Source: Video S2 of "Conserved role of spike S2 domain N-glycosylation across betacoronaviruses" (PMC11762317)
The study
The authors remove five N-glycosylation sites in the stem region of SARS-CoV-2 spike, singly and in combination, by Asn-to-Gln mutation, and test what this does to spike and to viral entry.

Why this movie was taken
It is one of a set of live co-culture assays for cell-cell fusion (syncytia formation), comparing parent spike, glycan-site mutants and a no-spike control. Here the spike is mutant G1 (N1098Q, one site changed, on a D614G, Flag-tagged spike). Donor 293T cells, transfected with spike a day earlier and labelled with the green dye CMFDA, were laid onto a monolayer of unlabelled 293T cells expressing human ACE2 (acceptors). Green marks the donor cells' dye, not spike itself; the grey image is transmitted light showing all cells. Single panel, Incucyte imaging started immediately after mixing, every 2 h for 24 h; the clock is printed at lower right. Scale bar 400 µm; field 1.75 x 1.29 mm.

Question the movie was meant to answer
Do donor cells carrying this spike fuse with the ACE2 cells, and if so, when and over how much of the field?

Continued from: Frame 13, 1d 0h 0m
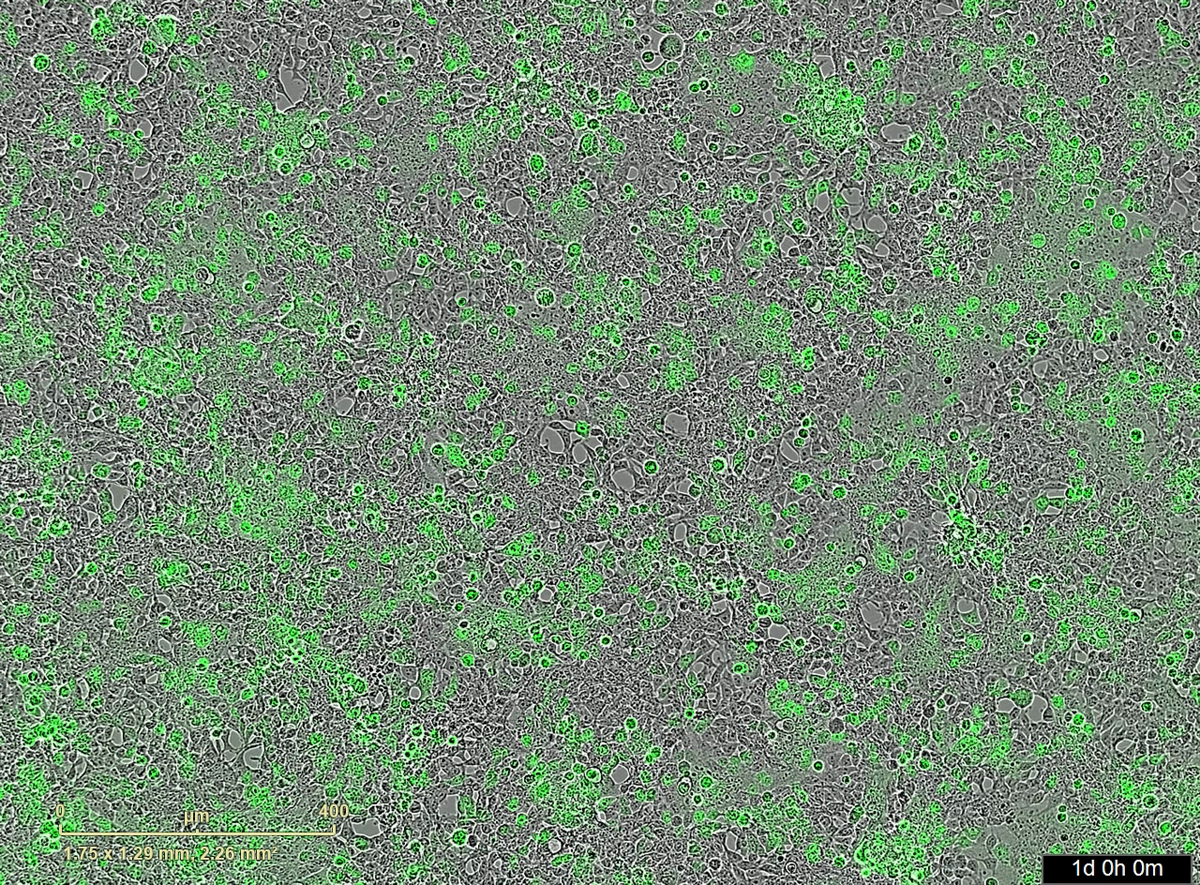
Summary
G1 spike on donor cells can bind ACE2 on acceptors. Once primed, S2 refolds and merges the two membranes, and CMFDA then dilutes into the shared cytoplasm. At 0 h almost all dye sat in separate, rounded donors. By 2 h the donors were attaching, and weak dyed patches 50–80 µm wide suggested the first fusions. By 6 h such patches were more numerous and reached 80–120 µm, while the monolayer had closed most large gaps. Dyed, border-poor areas grew gradually to about 9% of the field at 10 h and then stayed near 7–9%, perhaps because productive contacts ran out. Within that plateau, patches kept joining: smooth granular sheets on the right spanned roughly 200 µm at 14 h and lost their remaining internal outlines by 18 h. From 12 h on, some dyed bodies contracted into raised masses and several respread within 2–4 h, while broad sheets persisted among many single-sized cells.

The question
Probably yes. Donors carrying G1 spike appear to fuse with ACE2 cells: candidates appear at 2 h, the 6 h frame strengthens the case, and the borderless sheets at 14 and 18 h are the best evidence. The no-spike culture supports this. Its donors also settle, flatten and spread their dye, but dyed, border-poor areas stay at or below about 1% and none approaches these sheets in size. Most expansion of area came by 10 h, and fusion remained scattered to 24 h. A texture-and-dye estimate puts clear syncytia at about 7–9% of the field; this depends on the threshold (about 3% with a stricter one), and diluted dye could hide more. In the parent culture the same estimate reaches roughly 20–25%, with much larger sheets, so G1 looks less extensive here. These are single fields, and the parent culture is sparser, so that ranking is tentative. In another study, N1098Q spike was less cleaved but fused cells at levels comparable to wild type (PMC10891965). Nuclei and acceptor cytoplasm are unlabelled, so donor spreading or overlap explains some patches.

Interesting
Probable syncytia changed shape in both directions. One flat at 10 h was a raised mass at 12 h and flat again by 16 h. Another, flat at 16 h, was compact at 18 h, lobed at 20 h and a broad sheet again by 22 h; a third, rounded at 20–22 h, had flattened by 24 h. Shifting actomyosin tension and adhesion could explain this better than death, since the bodies kept dye and respread. The shape changes are fairly certain, the cause is not. Test with blebbistatin, a death dye and minute-scale imaging.

Some smooth sheets, clearest on the right at 18 h, hold very little dye. They may contain many acceptors per donor, so dyed area would underestimate fusion. Moderately confident; dye loss or thin cytoplasm could contribute. Label acceptors and nuclei separately and count nuclei per sheet.

One lower-middle syncytium kept a bright inclusion from 12 to 24 h. It could be a vacuole, an engulfed cell or a rounded cell lying on top. Its presence is fairly certain, its identity very uncertain. Test with confocal sections plus membrane, nuclear and lysosomal markers.

